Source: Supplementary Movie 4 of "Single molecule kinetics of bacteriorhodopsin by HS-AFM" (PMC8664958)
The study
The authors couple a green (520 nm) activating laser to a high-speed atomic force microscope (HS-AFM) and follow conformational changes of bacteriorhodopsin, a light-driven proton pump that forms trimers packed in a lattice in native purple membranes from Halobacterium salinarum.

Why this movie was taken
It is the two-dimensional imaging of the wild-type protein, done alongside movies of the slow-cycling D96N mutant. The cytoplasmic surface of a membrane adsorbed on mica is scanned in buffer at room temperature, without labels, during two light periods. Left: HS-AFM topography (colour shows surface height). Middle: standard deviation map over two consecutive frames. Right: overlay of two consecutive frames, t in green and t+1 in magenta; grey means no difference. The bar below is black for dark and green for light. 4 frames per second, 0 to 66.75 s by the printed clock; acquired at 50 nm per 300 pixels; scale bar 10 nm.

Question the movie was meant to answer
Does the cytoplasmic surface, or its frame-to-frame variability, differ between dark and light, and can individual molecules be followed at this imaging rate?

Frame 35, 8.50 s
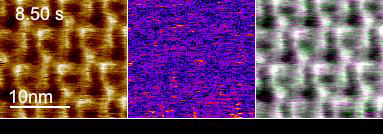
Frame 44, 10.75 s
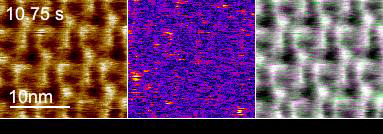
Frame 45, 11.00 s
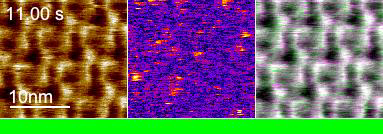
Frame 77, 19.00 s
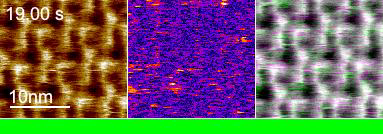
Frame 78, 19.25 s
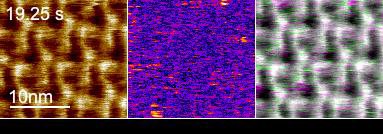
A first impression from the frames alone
The few recurrent dark fluctuations fall at positions equivalent to the light-activated sites. In the variability maps the lower-corner spot flares in darkness at 3.75, 8.50, 28.50, 32.25 and 34.25 s. Another lower-edge spot flares in darkness at 5.50 s, then becomes one of the most repeated lit sites (17.00, 41.75, 45.75, 51.25, 53.25, 55.25, 59.00 s). By eye both extend the same offset lattice as the interior sites that flicker only in light. The notes treat the corner as edge noise. Pure edge noise need not choose lattice-equivalent positions. One guess is that the E-F region can be displaced without a photon, thermally or by tip force where the scan is least stable, so light would raise the probability of a motion the protein can already make. The 5.50 s map also shows corner activity, so a shared edge disturbance remains possible.

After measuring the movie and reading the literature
Rare proton-pump openings without the activating light
With the green laser off, a handful of single light-driven proton-pump molecules (six clear cases in four recordings) change shape as they do in the light; the cause is untested and could be stray light or the microscope tip, and most of the corner flicker first reported is scan noise.

What is missing comes first. No tip-force series, moved field, or stray-light control exists in these files, so the cause of any dark movement is untested. The one proposed test that could be run, folding the dark variance onto the lattice, went against a general effect: without the lowest row the dark peak at the lit site disappears.

Bacteriorhodopsin opens its cytoplasmic gate by swinging the E-F loop outward, filling the pit at the centre of a "trefoil" of three neighbouring protomers. In light these pits flicker, one per unit cell. The first reader saw the rare dark flares in the lowest row on the same lattice. That position is right for two of three bottom-row sites.

The two sites differ. The corner's excursions lie within the off-site null, several are one to three scan lines thick, and the patch is noisier and drifts. The left site has one strong event, frame 25, five seconds before light: the pit fills across more than ten lines while the height beside it falls, as in lit events. It is 1 of 1,488 dark site-frames (amplitude 1.38; off-site maximum 0.88 in 68,572), against 214 loose-threshold events in 1,416 lit site-frames. The reader's repeated flaring is thus one event plus noise.

Other movies add five. In D96N before light, Movie 2 has three of 480 site-frames above every off-site value, and Movie 3 has one clean onset, lasting at least 12 s until the display window jumps. In the wild-type line scan, one ~50 ms step occurs in 73 s of darkness, a second after light-off. These sites are not at a scan edge, apart from frame 25. Movie 1 was unusable.

Seen, then: six rare, light-like events in two protein variants. Not seen: why. The long D96N event suits a stray photon, given the published ~10.5 s open time; the one-frame D96N events fit a tip-induced movement better; spontaneous opening has no evidence of its own. I give it 15%.

The source paper reports no changes without light from a two-second record. Its pulse figure looks flat between pulses, and D96N open states begin at pulses; both fit dark openings being rare. Its figures do not mark the events counted here. The paper is the nearest I opened; what remains new is this handful of unremarked dark events. Older purple-membrane force work was not found in the searched collection and could make them ordinary.

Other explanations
Scan-edge disturbance: fits the corner (weak streaks, noisy, drifting). Does not explain interior events in Movies 2, 3, 5. f25 lies at the lower edge of the display, so about 15% for that event.
Stray light or absorption of the AFM laser: fits Movie 3's >=12 s event (published D96N open time ~10.5 s). Against: all 3 Movie 2 events last one frame at 1 frame/s, unlikely for that lifetime. No stray-light control in the Methods passages read.
Tip-induced displacement: fits short Movie 2 events and their repeat at one site; against: >=12 s in Movie 3. No force data.
Spontaneous/thermal opening: same signature, no positive evidence separating it.
Leftover activation: Movie 3 onset follows five closed frames; Movie 2 events precede the light. History before the files is unknown; several Movie 3 sites are already high at the start. Movie 5 event comes 1 s after light-off, and a laser tail cannot be fully excluded.
Bar mis-timing: bar and activity agree within about 3 frames in Movie 4; f25 is 20 frames before light.
Debris: could fill a pit for one frame but does not predict the paired height loss.

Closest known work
Nearest opened: PMC8664958, the source. Same proteins, movies, trefoil and E-F loop displacement; it assigns openings to light. What is left as new: six dark events in its own movies, unremarked.
PMC4029730: opened by keyword only, nothing relevant returned.
Abstract openings only: PMC6941954 (dark-state proton displacement in bR by NMR; not loop opening); PMC10923925 (thermal retinal isomerisation in the dark; not gate movement); PMC12785683 (spontaneous opening of apo P-glycoprotein by HS-AFM; other protein).
Remembered, not opened: AFM force-bending of purple-membrane loops, and earlier D96N HS-AFM papers. They could make this ordinary; the searched collection did not return them.

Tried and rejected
General dark variance peak at the lit site: absent without the lowest row (the y>=97 fold was incomplete, z undefined). Corner as a light-like switch: within null (16, 21). Movie 2 (65,15) f20, counted in my earlier draft: shape fails (r 0.29), dropped (42). Movie 3 simultaneous late onsets (82, 211, 267, 338, 356): many sites change together, like the confirmed window jump at 17->18 (29, 44). Only 1 onset survived in 3,197 site-frames; the filter (3-frame persistence) misses short ones. Movie 3 sites already high at the start or after the jump, e.g. (53,110), (122,227), (165,233): no clean onset, not counted. Movie 5: 23 of 24 dark dipole hits not counted, some being contrast jumps or flashes (44.24, 50.71 s); the detector alone is not specific (34). Movie 1: debris (35). Movie 4 f267: end of file.

